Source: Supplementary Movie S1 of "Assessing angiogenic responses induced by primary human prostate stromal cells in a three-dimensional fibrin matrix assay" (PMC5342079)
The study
The authors use a three-dimensional culture assay to study how human endothelial cells respond to factors secreted by stromal cells, and to drugs. Human umbilical vein endothelial cells (HUVECs) are attached to gelatin-coated dextran (Cytodex) beads overnight, and the coated beads are embedded in a fibrin gel under EGM2 growth medium.

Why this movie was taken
It is part of the basic description of the assay over time. Concentrated conditioned medium from stromal cells was added; the movie legend does not say which stromal culture it came from. No drug is mentioned. It is a single-panel greyscale transmitted-light time-lapse with no fluorescent marker. The large round objects are the cell-coated beads. A printed clock runs from day 0, 0:00 to day 10, 19:18 (apparently hours:minutes), in 377 frames, so about 41 min per frame on average if evenly spaced. The printed scale bar is 300 µm.

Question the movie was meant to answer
What do the endothelial cells on the beads do in the surrounding gel over about 10 days with stromal conditioned medium, and when do any changes happen?

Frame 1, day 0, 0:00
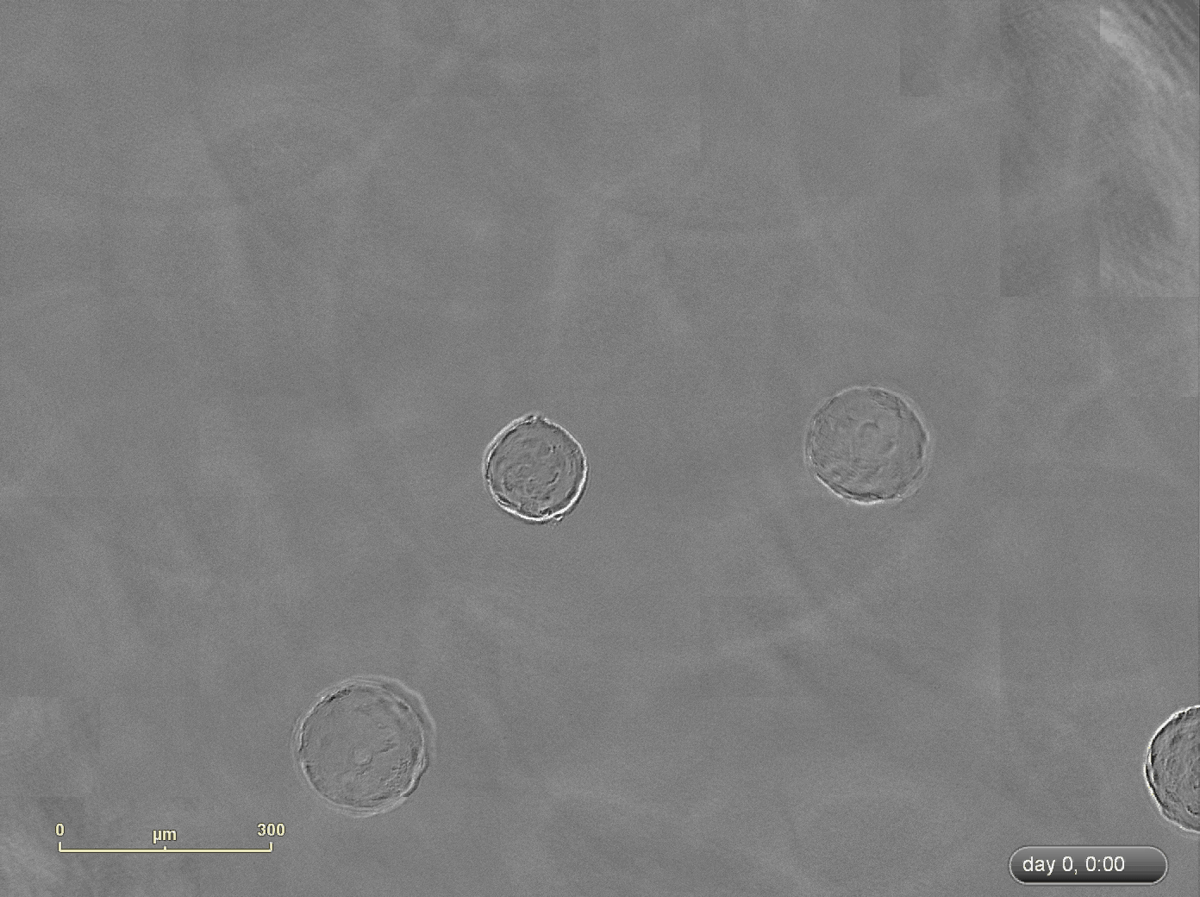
The endothelial cells here sit as a coat on gelatin-covered dextran beads, a rough stand-in for the wall of a parent vessel, and the fibrin around them stands in for the provisional matrix of a wound or clot. In other bead assays of this kind, VEGF and other growth factors in the medium push some cells to become tip cells. These extend filopodia, degrade fibrin with membrane-bound and secreted proteases and pull forward on integrins, while the stalk cells behind them divide, stay joined through VE-cadherin and may later open a lumen. Growth medium alone usually supports this poorly; stromal cells supply further factors, such as HGF and angiopoietin-1, and matrix proteins that stabilise sprouts. Here only their concentrated conditioned medium is given, so any stromal influence must come from secreted products, without contact with living stromal cells.

At day 0 the endothelium is quiescent in shape. Three whole beads, about 150 to 190 µm across, and one partly in view carry a thin, uneven rim and a wrinkled surface, consistent with flattened, spread HUVECs, though single cell borders cannot be resolved. The smallest bead has slight bumps at its edge, probably thicker cell bodies. No process enters the gel, and no cells are visible between the beads, so later invasion should originate from these coats.

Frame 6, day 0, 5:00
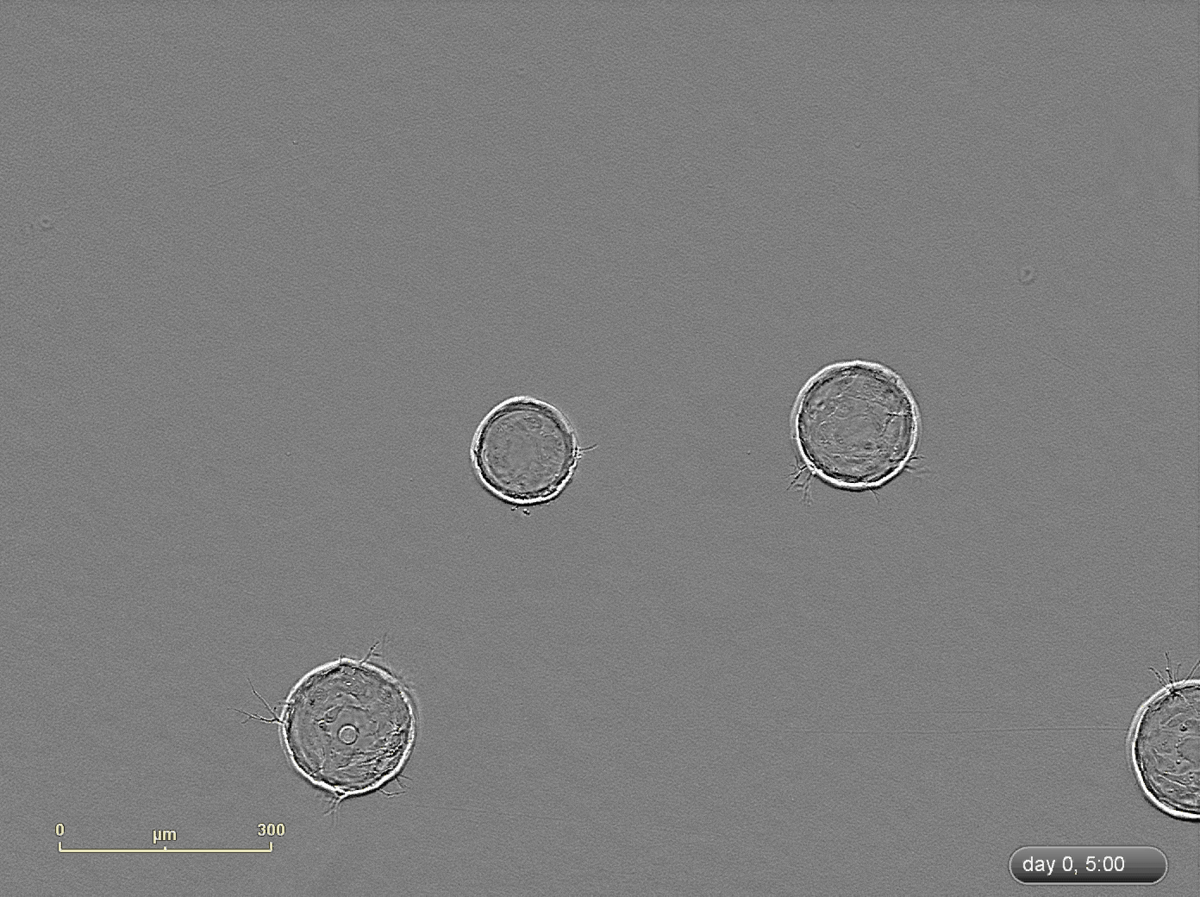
The endothelium has left its resting shape and begun to probe the fibrin, within about 3 to 5 hours. At 2:00 the coats are in sharp focus and carry at most tiny bumps, so the onset is real. Tiny spikes show on two beads by 3:00, several beads bear processes by 4:00, and by 5:00 all four have fine, often branched ones, the longest about 70 to 80 µm.

The cell bodies appear to remain on the beads, so this is extension of protrusions, not yet migration. It is also too fast to depend on division, since HUVECs usually need most of a day per cycle. Actin polymerisation, probably with microtubules supporting the longer branches, would drive the arms while integrins grip fibrin. Their arrangement in a few clusters per bead fits tip-cell selection by Dll4–Notch, but local gaps in the coat or arms outside the focal plane could also explain it. The arms point in various directions, with no clear bias toward neighbouring beads.

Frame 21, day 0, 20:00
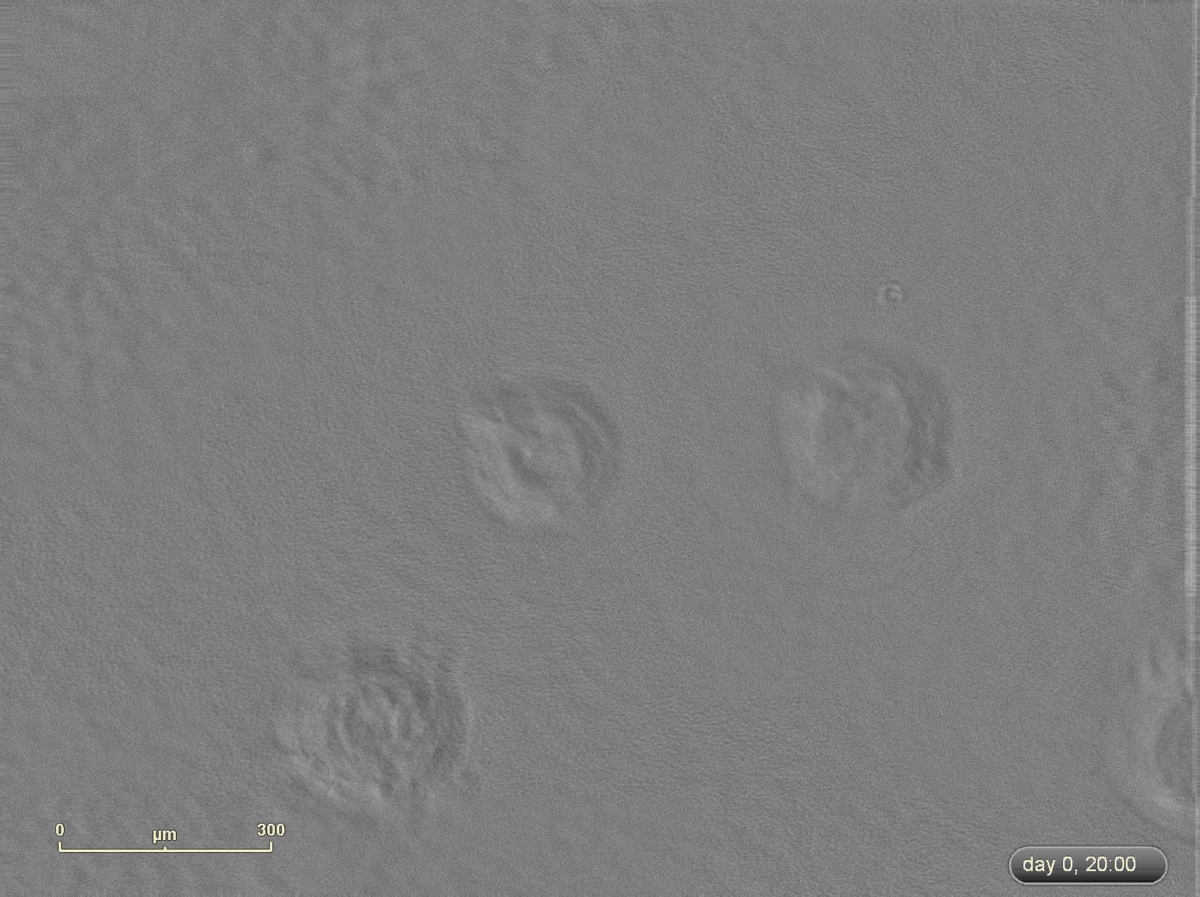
The endothelium is still exploring the fibrin rather than building lasting sprouts: through 18:00 its arms change place and branching, but maximum reach grows little. The smallest bead withdraws its first short arm by 12:00 and instead sends fine arms from another side, which branch at 15:00 and reach about 80 µm by 18:00, so activation is staggered around the coat. The right-hand whole bead's longest arm reaches roughly 80 µm at 12:00 and keeps that reach at 15:00 and 18:00, although its outer half looks faint and beaded at 15:00. Such turnover suggests actin-driven extension competing with actomyosin retraction, with only some arms anchored firmly enough to last.

Some cells may be starting to invade. On the partly visible bead, fine branches give way to thicker, knobbed stubs by 15:00 to 18:00, probably as cytoplasm moves into them. Beside the lower-left bead, a compact body lies in the gel from 15:00, where a long arm stood at 12:00; it could be a detached or dying cell, or a fragment.

The 20:00 frame is out of focus, so the missing arms do not mean retraction.

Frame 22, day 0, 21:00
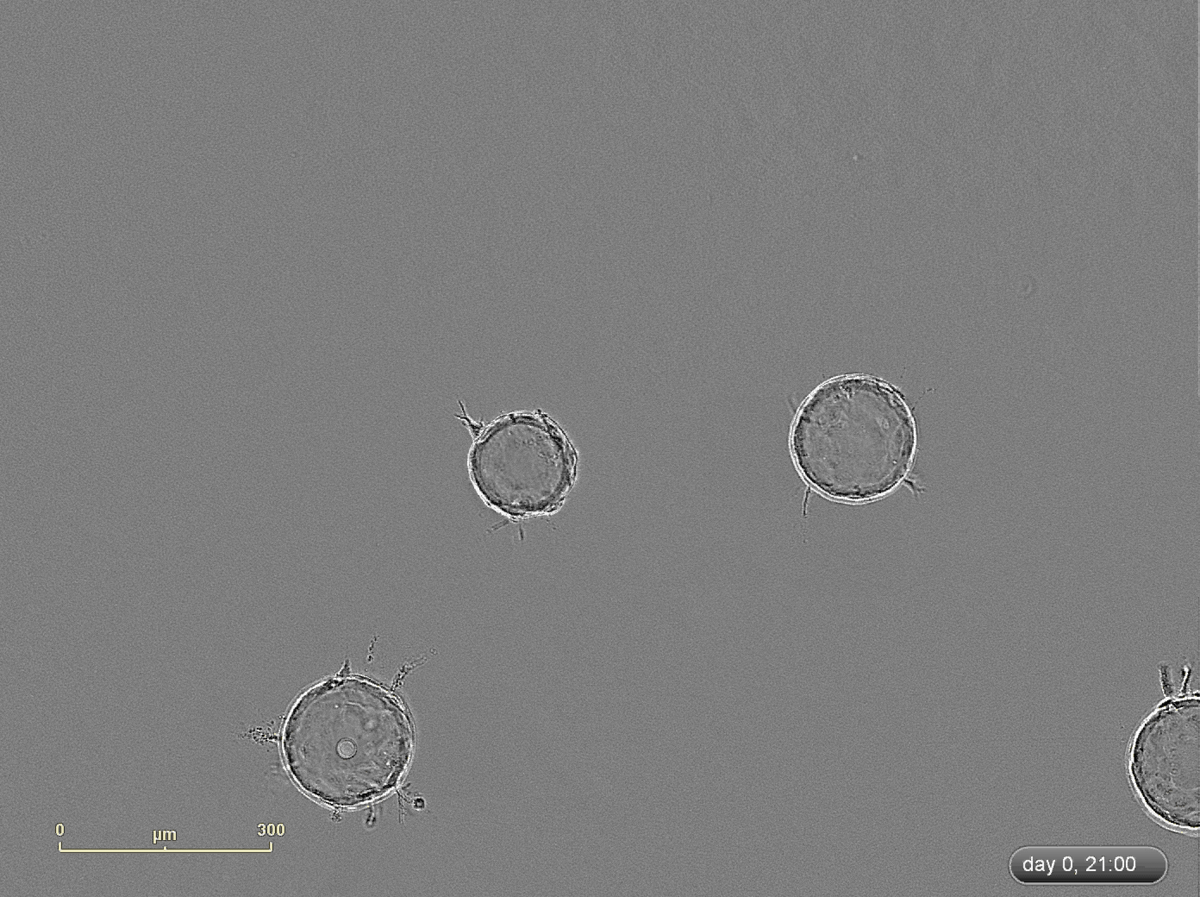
The endothelium kept its sprouting activity through the out-of-focus hour: with the gel sharp again, all four beads still bear arms, which confirms that their absence at 20:00 was not a collapse. The cells remain in the probing phase, since their bodies still appear to stay on the beads and no multicellular sprout has formed.

The partly visible bead looks closest to invasion, with two thick stubs about 45 µm long standing side by side, probably filled with cytoplasm. The lower-left bead has the most arms, reaching roughly 80 µm, but several look beaded or broken into dots. One such dotted line has kept the same place since 12:00, which favours remnants stuck to the fibrin after an arm retracted over thin branches weaving through the focal plane. On the right-hand whole bead the downward arm now reaches only about 45 µm, so it has drawn back since 18:00. The compact body beside the lower-left bead persists, and a short process seems to reach it, so it may still be tethered rather than detached.

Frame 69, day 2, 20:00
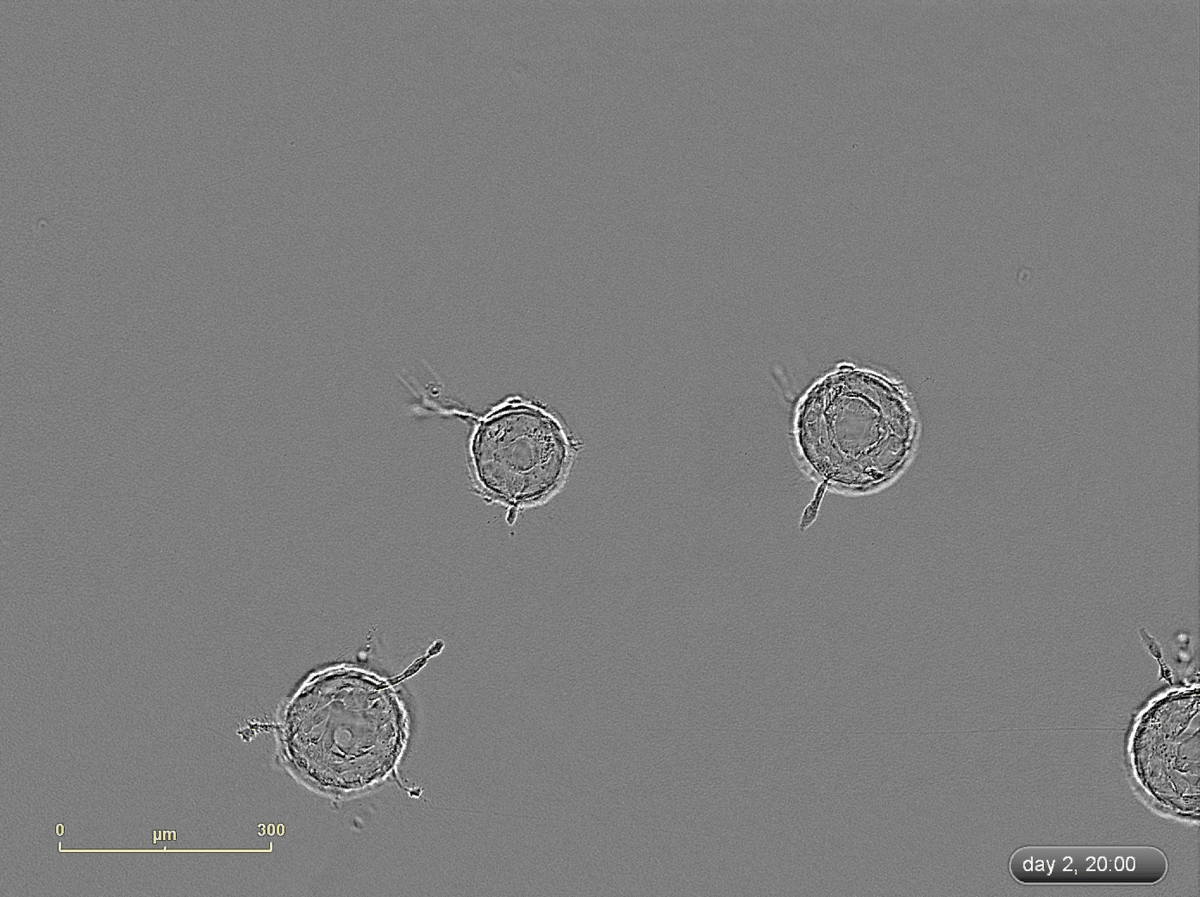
The endothelium is moving from probing to invasion: it now keeps fewer arms, and those that remain are thicker and probably contain cell bodies. Through day 1 turnover continued with little net gain; the right-hand whole bead lost its lower-right arm after about 13:00, while a rounded bulge on its lower-left side, visible from about 19:00, grew slowly. By day 2, 20:00 it is a spindle about 75 µm long, swollen near its tip on a thin neck. The partly visible bead and the upper-right side of the lower-left bead bear similar ones. Such swellings suggest nuclei pulled forward by actomyosin through fibrin loosened by proteases, though no nucleus is resolved. The smallest bead's persistent arm reaches roughly 120 µm and branches at its tip, like a tip cell. The jump since 12:00 may be partly a change of focus.

Where earlier arms stood, rows of dots keep their place for a day or more, probably bits of membrane or adhesion left on the fibrin by retracting cells. The compact body beside the lower-left bead sits at the end of a process, favouring a tethered cell. Rounded bodies above the partly visible bead may be rounding or dying cells, or defocused sprout parts. Multicellular sprouts and lumens are not yet evident.

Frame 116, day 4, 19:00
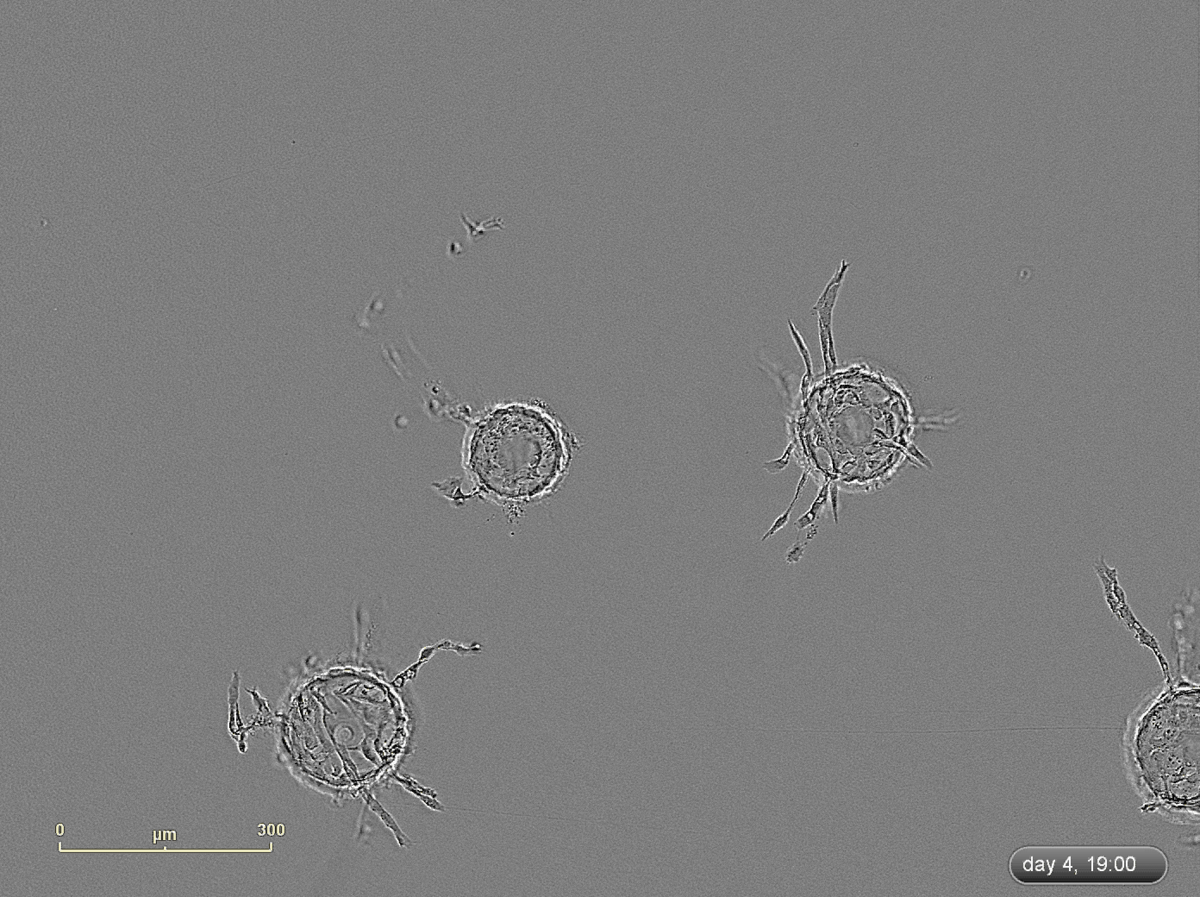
The endothelium has entered sustained invasion, with sprouts gaining length and new ones being recruited. The partly visible bead's spindle grew from about 85 to nearly 200 µm, mostly before day 4, 11:00. The right-hand whole bead had one clear main sprout until day 3, 12:00; its upper sprout, now about 150 µm, appeared at about 13:00 to 15:00, and most others followed during day 4. In other bead cultures with VEGF, elongation also starts near day 4 (PMC10849774). Such a delay suggests that coat cells become invasive gradually, perhaps helped by division and fibrin breakdown, though no clear mitosis is visible.

Invasion is already fragile. The right-hand bead's first sprout turned granular at its tip from day 3, 15:00, probably blebbing or dying. Beside it, a newer sprout broke by day 4, 11:00, leaving a spindle-shaped cell in the gel, and was linked again through a thin thread by 13:00. This fits traction on junctions that can re-form.

From the smallest bead's long arm, a leading cell or sprout tip has advanced at roughly 7 µm/h since day 3, 12:00 and now lies about 270 µm away, with only faint, broken traces behind. On the lower-left bead, the tethered compact body has given way to a growing sprout, while the older upper-right one has stalled.

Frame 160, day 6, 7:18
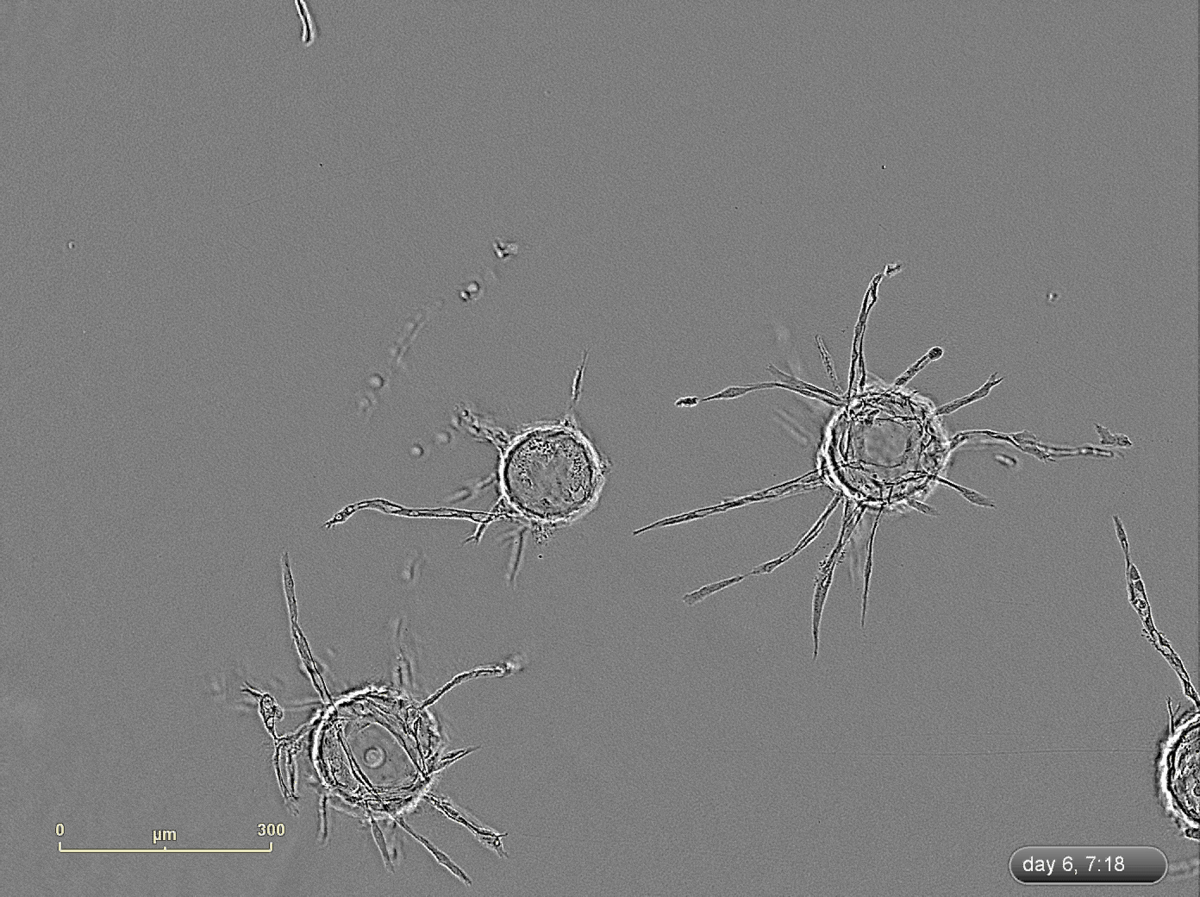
The endothelium has shifted from recruiting invaders to lengthening many sprouts. On the right-hand bead, several now exceed 200 µm. Its left sprout ran from about 100 to 280 µm between day 5, 12:00 and 21:00, near 20 µm/h through open gel, and then stalled, while the one below it stopped at about 210 µm. The smallest bead's lower-left stub became a sprout of about 250 µm, growing roughly 5 µm/h after day 5, 2:00. Repeated swellings suggest several cells in file, probably replenished by division; their paired outlines could be walls of a lumen or just cell edges.

The endothelium also sheds cells from its tips. The partly visible bead's sprout had reached about 320 µm when its leading cell pulled away between day 5, 14:00 and 15:00, leaving a rounded, recoiled end. The sprout had regrown to a similar length by day 6, 0:48, so a follower probably became the tip, and then shortened again. The shed cell kept changing shape and crawled toward the right-hand bead's sprout, which it met in projection by 3:48; fusion is unproven. Separation therefore need not kill the cell.

The smallest bead's distant leading cell has made no net advance and looks more compact, favouring stalling or decline. A further sprout has entered from above, presumably from a bead outside the field.

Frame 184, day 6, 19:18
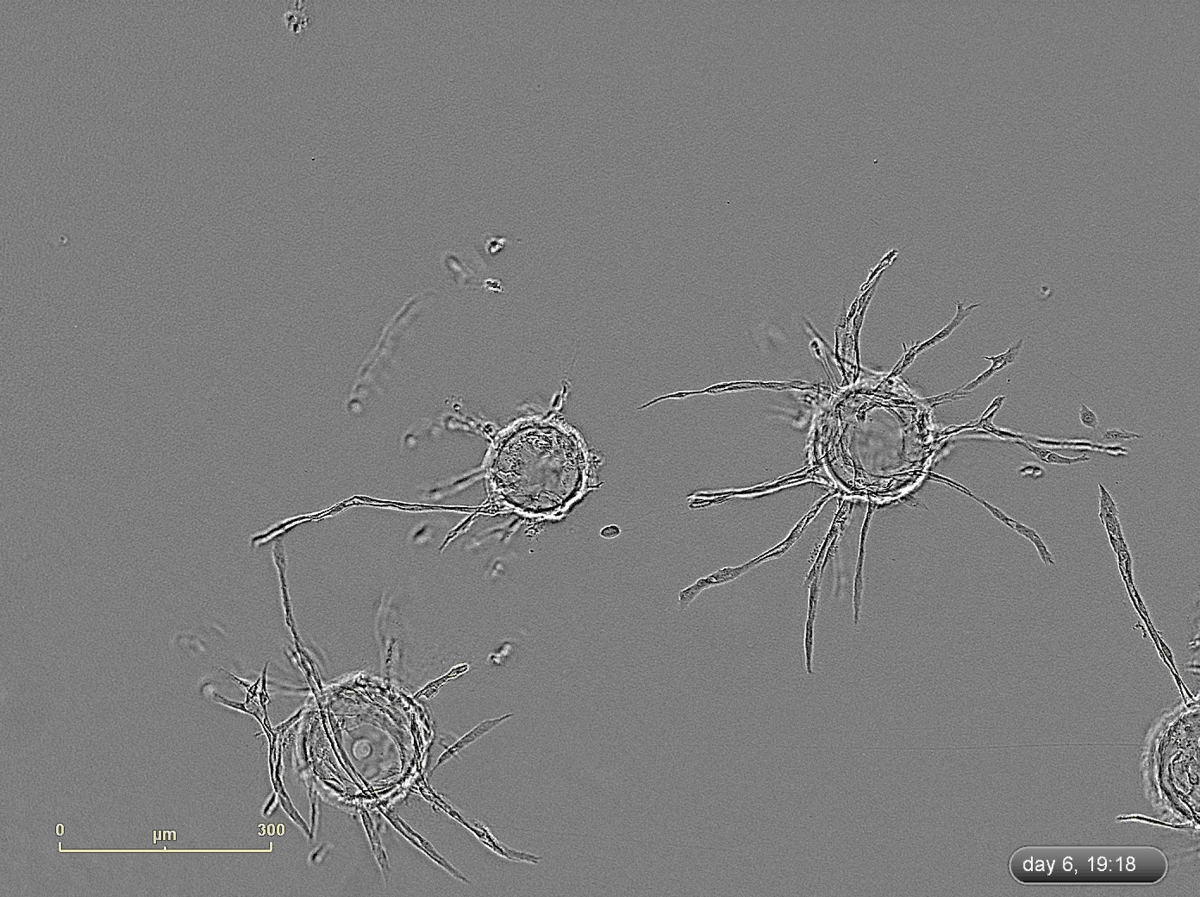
The endothelial network is now building and breaking at once: sprouts from different beads approach while several lose their leading cells. The smallest bead's main sprout grew from about 250 to 340 µm and came tip to tip with the lower-left bead's upper sprout at about 15:18, but the two had parted again by 17:18 and then overlapped, so a crossing at different depths is as likely as an early anastomosis. The partly visible bead's sprout reached the right-hand bead's sprout by about 15:18, then withdrew roughly 70 µm as a cell near its tip rounded and briefly showed two lobes at 17:48; division or blebbing could explain this.

On the right-hand bead, the lower-right sprout lengthened steadily from about 90 to 200 µm. The long left sprout thinned behind its leading cell, which hung on by a fine thread at 17:18 and separated by 18:18. The sprout's reach fell by some 165 µm, of which the stalk's own recoil was about 45 µm, and the shed cell rounded up. The upper-right sprout lost its tip cell at 15:18 but was joined to it again by 18:18, while the side branch below pulled back by about 55 µm at 16:48 without visibly shedding one. Tip-cell traction probably exceeds junction strength and lets stalks recoil, yet the quick rejoining shows that such junctions can re-form.

